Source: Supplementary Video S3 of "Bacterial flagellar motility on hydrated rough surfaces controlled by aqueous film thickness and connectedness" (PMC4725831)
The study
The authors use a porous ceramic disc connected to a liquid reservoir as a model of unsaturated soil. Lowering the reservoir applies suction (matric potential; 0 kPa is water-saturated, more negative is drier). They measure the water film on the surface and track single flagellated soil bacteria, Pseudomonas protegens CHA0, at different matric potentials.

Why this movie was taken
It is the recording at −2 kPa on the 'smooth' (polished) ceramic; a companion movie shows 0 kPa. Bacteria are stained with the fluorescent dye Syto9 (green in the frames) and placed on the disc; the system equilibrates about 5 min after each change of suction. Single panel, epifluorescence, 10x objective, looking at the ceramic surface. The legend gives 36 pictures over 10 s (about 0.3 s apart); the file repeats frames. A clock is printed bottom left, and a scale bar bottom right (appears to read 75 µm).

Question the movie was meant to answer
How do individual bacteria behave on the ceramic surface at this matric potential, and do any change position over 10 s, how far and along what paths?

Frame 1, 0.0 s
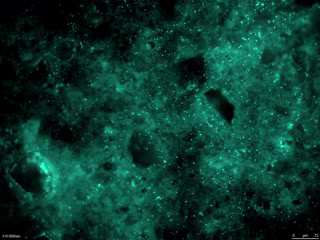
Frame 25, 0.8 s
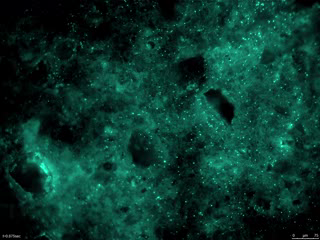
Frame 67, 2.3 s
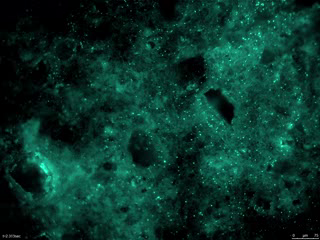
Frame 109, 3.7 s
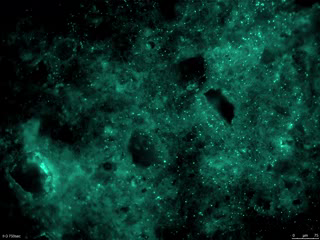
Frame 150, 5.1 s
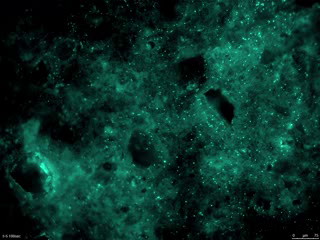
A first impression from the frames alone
By capillarity the dark pits could still be full of water at −2 kPa, so the traveller's stop at a pit margin may not mark the end of its water. Seen: the pits are roughly 70–100 µm across. The rounded pit has a faint glow and distinct cells inside, one of which wanders according to the notes; the squarish pit is almost black, and the angular pit has a glow in only part of its interior. Established: for wetting water at −2 kPa, a spherical meniscus has a radius of about 72 µm (the notes' 36 µm is for a one-directional curvature). Such a meniscus across an 80 µm opening would sag only about 12 µm, so a deeper pit need not drain. Inference: pits may be swimmable pools whose cells leave focus, which would hide movers and explain the dark interiors. The traveller's stall at the squarish pit would then reflect a pinned meniscus at the rim, a reversal, or partial loss from focus instead of dry ground. Surfactant or poor wetting would weaken this estimate.

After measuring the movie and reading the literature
Swimmer pauses at a dark pit, then leaves
The one swimming cell said to stop at a dark pit only lingered there and then swam away, and whether the pits still held water under this mild suction cannot be told from the movie, although the paper's height scans of other pits suggest that some water can stay.

What cannot be said comes first: this movie does not show whether the pits hold water. None of the three pit interiors was tested by tracer or focal stack, and neither surface tension nor contact angle is reported.

Bacteria swim poorly on ceramic at -2 kPa because the water film is thin and broken up. The first reader proposed that the dark pits could still be full of water, hiding swimmers, so that a traveller's stop at a pit need not mark the end of its water.

All three pits are there, roughly 70-90 µm by bounding box, though the angular one is narrow. The account of the traveller is wrong. This one cell drifted in from the east, hovered on the margin of the squarish pit from about 1.7 to 5.3 s, then left at a net 5 µm/s. It was still moving in the last sample, 30 µm away. Of 582 stationary cells measured the same way, 95% strayed less than 1.9 µm; the traveller covered 34 µm. It was over the dark lobe in 10-18 of 37 samples depending on the mask, only one to three pixels deep, and it stayed sharp. I infer that this one margin was wet. Why the cell lingered is untested. The 'wanderer inside' the rounded pit is at its rim.

Darkness is not a sign of dryness or of depth of water: saturated pits in Video S2 are as dark. Few movers in pits is no test either, since about one is expected. Simulated swimmers were recovered to 15-20 µm of defocus, but less so at 30 µm, so shallow crowds are unlikely and deep swimmers remain possible. In S2 the largest pit has events near its edge, a correction to my first count.

The capillary arithmetic is right: 72 µm radius, 7-13 µm sag. The paper pulls both ways. Its text and Fig. 1 say micropools vanish at -2 kPa, and polished discs are mostly shallow. Yet Fig. 2, in other areas, shows smooth surfaces sunk in pits, with three eye-read radii of 49-100 µm, and Fig. S1 draws cells in water at the bottom of a hollow. Thickness was discarded where the bottom was not seen.

Verdict: 'not necessarily dry' is reasonable, 'full' is unsupported, 'hides swimmers' is untested, and a terminal stop is contradicted. Retained water in hollows is ordinary capillarity, already drawn and imaged, if not discussed, in the source paper. What remains is one cell's visit to one pit margin.

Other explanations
1. Pits drained to a thin film on floor and walls (about 0.4). For: Fig. 1b, its legend and text; shallow polished surface. Against: smooth sunken surfaces in Fig. 2.
2. Dark only because the floor is below focus or takes up little dye. For: S2 pits are as dark at 0 kPa (e.g. 6.3 vs 39.7). So darkness is no test of water; this rival is compatible with either state.
3. Hidden swimmers (about 0.1). Injected 7 µm/s cells were recovered in 100% of frames down to 15 µm defocus, 80-100% at 20 µm, 3-60% at 30 µm (added after compression, so optimistic). Shallow swimmers would be seen; but only about one mover is expected in this pit area, so absence means little, and deep swimmers are not excluded.
4. Traveller's linger: reversal, surface contact or a pinned meniscus cannot be separated with one cell. Loss from focus is contradicted: FWHM 3.2 µm before, 2.2 during, 3.1 after, peak 61-87 during vs 48-75 before. It could have turned back at dry ground; a terminal stop there is contradicted.

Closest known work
Nearest: PMC4725831 (source, opened). Same: disc, suction, smooth film-like surfaces sunk in pits at -2 kPa (Fig. 2) and water kept in hollows as a concept (Fig. S1). Differs: text calls micropools gone and no cell is related to a pit. Left as new: one cell's pause and departure at one pit margin, an anecdote.
PMC6414393 (passages read): dispersal on porous ceramic at -3.1 to -8.4 kPa; community level, no pits.
PMC9476585 (passages read): motile bacteria disperse along menisci on printed bars; other geometry, no suction-controlled pits.
PMC6824842 (opening only): pinned microdroplets on drying surfaces. PMC5381366 (opening only): model of consortia on hydrated rough surfaces.

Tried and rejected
Pit darkness as a wetness signal: rejected (S2 equally dark). Mover density in pits: underpowered, ~1 expected. My first S2 count of zero movers in pits: narrowed, because the mask missed the largest pit, whose edge has events. Exact distance of the traveller from the dark area at the end: 8-27 µm depending on mask, so only 'outside' is kept. Pit dimming (squarish 14.8 to 5.6, lit 91 to 73): unsafe, mixed with bleaching, black level and compression. Hot pixels: no counterpart in S2; shared red outliers 22 vs 23 by chance. Splitting the file by the printed clock found 24 of 36 pictures, so it was sampled every 8 frames. Fifteen events at (177,170) are in another dark patch.

